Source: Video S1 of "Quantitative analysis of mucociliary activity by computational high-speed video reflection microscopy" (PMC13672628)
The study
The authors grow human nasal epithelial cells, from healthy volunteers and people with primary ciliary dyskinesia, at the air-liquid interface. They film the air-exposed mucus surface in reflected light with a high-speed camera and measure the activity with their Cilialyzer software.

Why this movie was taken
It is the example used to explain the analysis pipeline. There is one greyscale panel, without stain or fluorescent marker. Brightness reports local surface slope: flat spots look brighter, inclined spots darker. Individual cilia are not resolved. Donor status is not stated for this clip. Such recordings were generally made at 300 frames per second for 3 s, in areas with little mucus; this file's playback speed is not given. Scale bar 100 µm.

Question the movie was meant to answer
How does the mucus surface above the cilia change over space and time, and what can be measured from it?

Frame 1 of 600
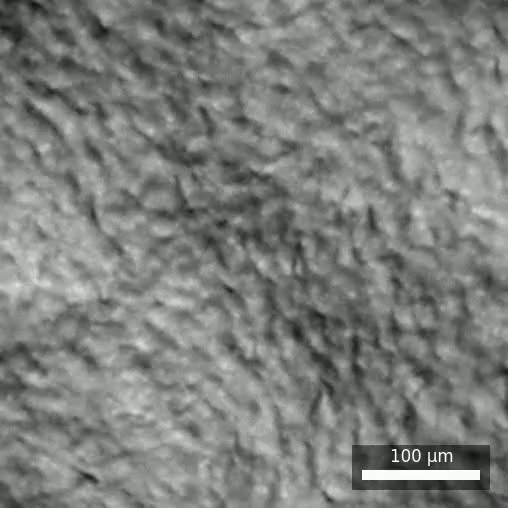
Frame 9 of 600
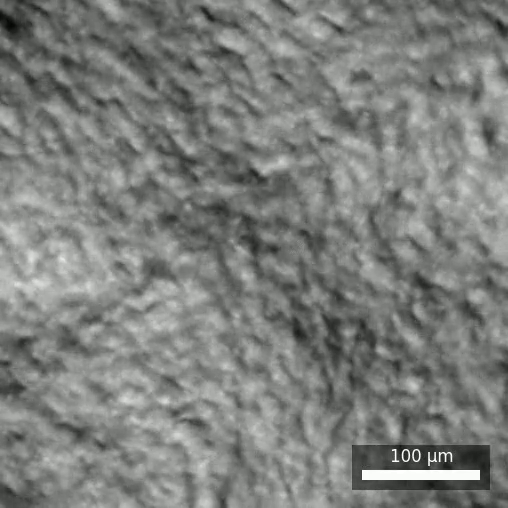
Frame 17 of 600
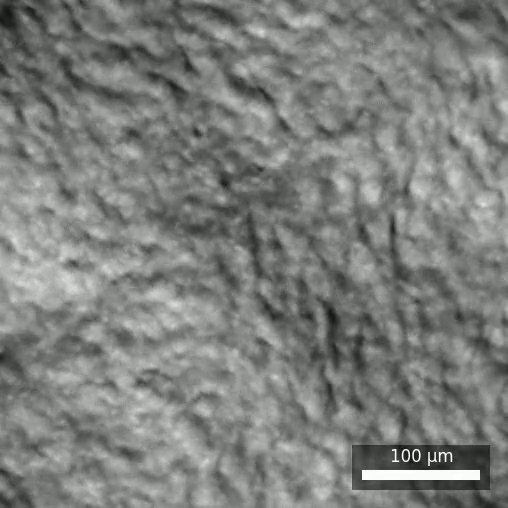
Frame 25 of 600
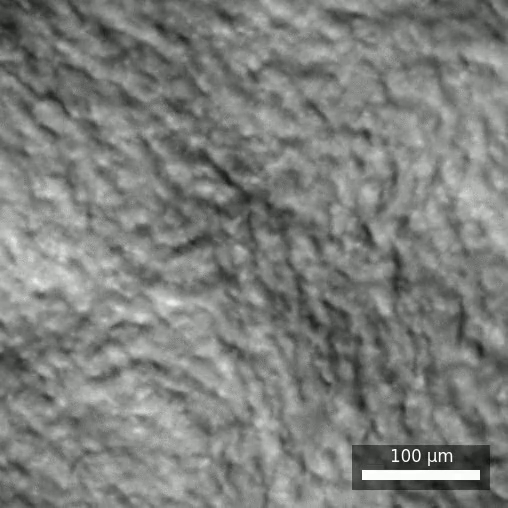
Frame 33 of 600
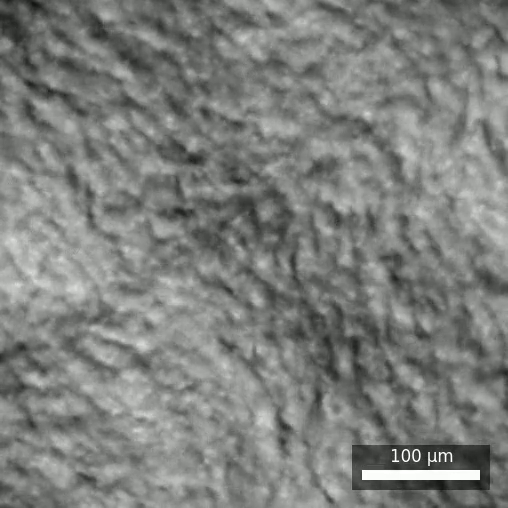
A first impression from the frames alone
A non-moving feature marks the border between an 8 Hz and a 10 Hz cell group. In the kymograph, outward streaks recur about every 36–37 frames, while the adjoining segment darkens 21 times, about every 29–30 frames. The change of rhythm is confined to a few micrometres, stays in place for the whole clip and coincides with a faint stationary bright band. The pulsing segment's other end is also sharp and fixed. Cilia coupled only through fluid and a continuous mucus layer might be expected to blend their tempos. A lasting border instead suggests a structural break, such as a non-ciliated cell, a change in ciliary alignment or a mucus ridge that weakens coupling. That the feature causes the break is my inference from one line.

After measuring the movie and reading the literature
Patches of beat rate, no fixed border shown
Neighbouring patches of airway surface really do pulse at about 8 and 10 beats per second, but the border is not a thin line at the fixed bright feature, so it looks like the ordinary patchwork the authors already map.

What these files cannot test comes first: no cilia, cell borders or mucins are visible, so the cause of any border stays open.

The two rhythms are real. On the line at x=475, assuming 300 frames per second, the outer segment beats mainly at about 8.2 Hz and the inner one at about 10.1 Hz. In two seconds they complete 15.6 and 19.5 cycles, while the inner block stays locked over about 20 µm.

The border differs from the description. Tempo climbs over 25-30 µm with a pause at 17.9 cycles. The bright band lies in that pause, 12 µm from the crossing at this column and 37 µm at x=490. Whether the border stays put is mixed: at 4 of 9 columns it shifts between halves by more than a fixed-border simulation allows, while at 4 of 9 it moves no more than 7 pixels. I therefore withdraw the claim that it moves as a whole.

Across the field, frequency is a lasting mosaic. Halves of the clip agree in 34 of 34 blocks in S1 and 34 of 34 in the independent S3, and in none of 16 surrogate movies. Do frequency steps follow fixed bright relief? In S1 there is a small excess (p=0.022, uncorrected), in S3 none (p=0.24). Against a synthetic map wholly built on relief, these equal about 10% and 5%. A strong general link would have been seen; an occasional one would not.

Several results favour the first reader. Steps sit at weak oscillation more than in all 8 surrogates in each movie, narrowly in S3. The locked block's lower end falls at nearly the same height in 7 of 7 columns, though without an exceptional brightness gradient in any; its upper end has one in 2 of 7. Steps this large are uncommon, about 4% of pairs.

The simplest reading is neighbouring patches with different preferred rates and a zone of phase slips. A structural break remains possible, but its cause is untested and the named bright feature is not at the step.

The paper already describes patchy frequency maps, measures patch size and doubts fixed cellular structure as sole cause of patchy coordination. No figure image could be opened, so Fig. 6 is judged from its caption and text. Zebrafish nose shows stable frequency patches linked to single cells; a model proposes unciliated cells as setting patch size. What remains is a mostly negative relief test in two fields.

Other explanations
1) Structural break (non-ciliated cell, mucus ridge, alignment change) at this border: about 0.15. For: clean 3.9-cycle slip; fixed border at 4 of 9 columns; low-amplitude seams beyond 16 of 16 surrogates across two movies (S3 margin tiny); 2 of 7 brightness coincidences. Against: bright band 12-37 µm from the crossing; broad intermediate zone; little relief-following in 2 fields. Weak coupling without visible relief is not excluded.
2) Sharpness made by taking the spectral maximum along one line: a contributor. Surrogates have as many steep pixels (0.124-0.128) as the real field (0.117). It cannot explain lasting rates.
3) Chance wave interference: about 0.03. Against: surrogates show no half-to-half persistence (16 of 16).
4) Local mucus thickness or rheology alone: about 0.07, untested; no thickness channel.
5) Drift or repeated frames: excluded.

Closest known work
Nearest opened: PMC13672628 (source). Same: patchy frequency map in this same preparation, example video S1. Differs: no single border followed, no relief test in the text read.
PMC9940908 (opened by passages; zebrafish nose): frequency patches stable over time; an individual cell's rate matches its patch; no global synchronisation. Differs: fish, transmitted light.
PMC6994478 (opened by passages; model by the same first author): unciliated cells proposed to set patch size. Same idea as the first reader's barrier; model only.
PMC8827335 and PMC12193728: opened by word search, no relevant passage.
PMC6467870, PMC5799192: search results only.
Left as new: only a mostly negative relief test in two fields and the phase-slip description of one border.

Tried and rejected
Drift and duplicate frames: none. My earlier statement that the whole border moves 17 µm was withdrawn: it rested on one column; nine columns are mixed. My earlier statement that the far end meets a brightness rise was weakened: the gradient is exceptional in 0 of 7 columns. Dark, absolute and slope relief: no association. Video S2 as replicate: same field. MOESM6: composite panels of another site. S3 was decoded every second frame, 150 fps assumed. The fixed-border simulation uses one assumed bandwidth and border width, so its limit is approximate.

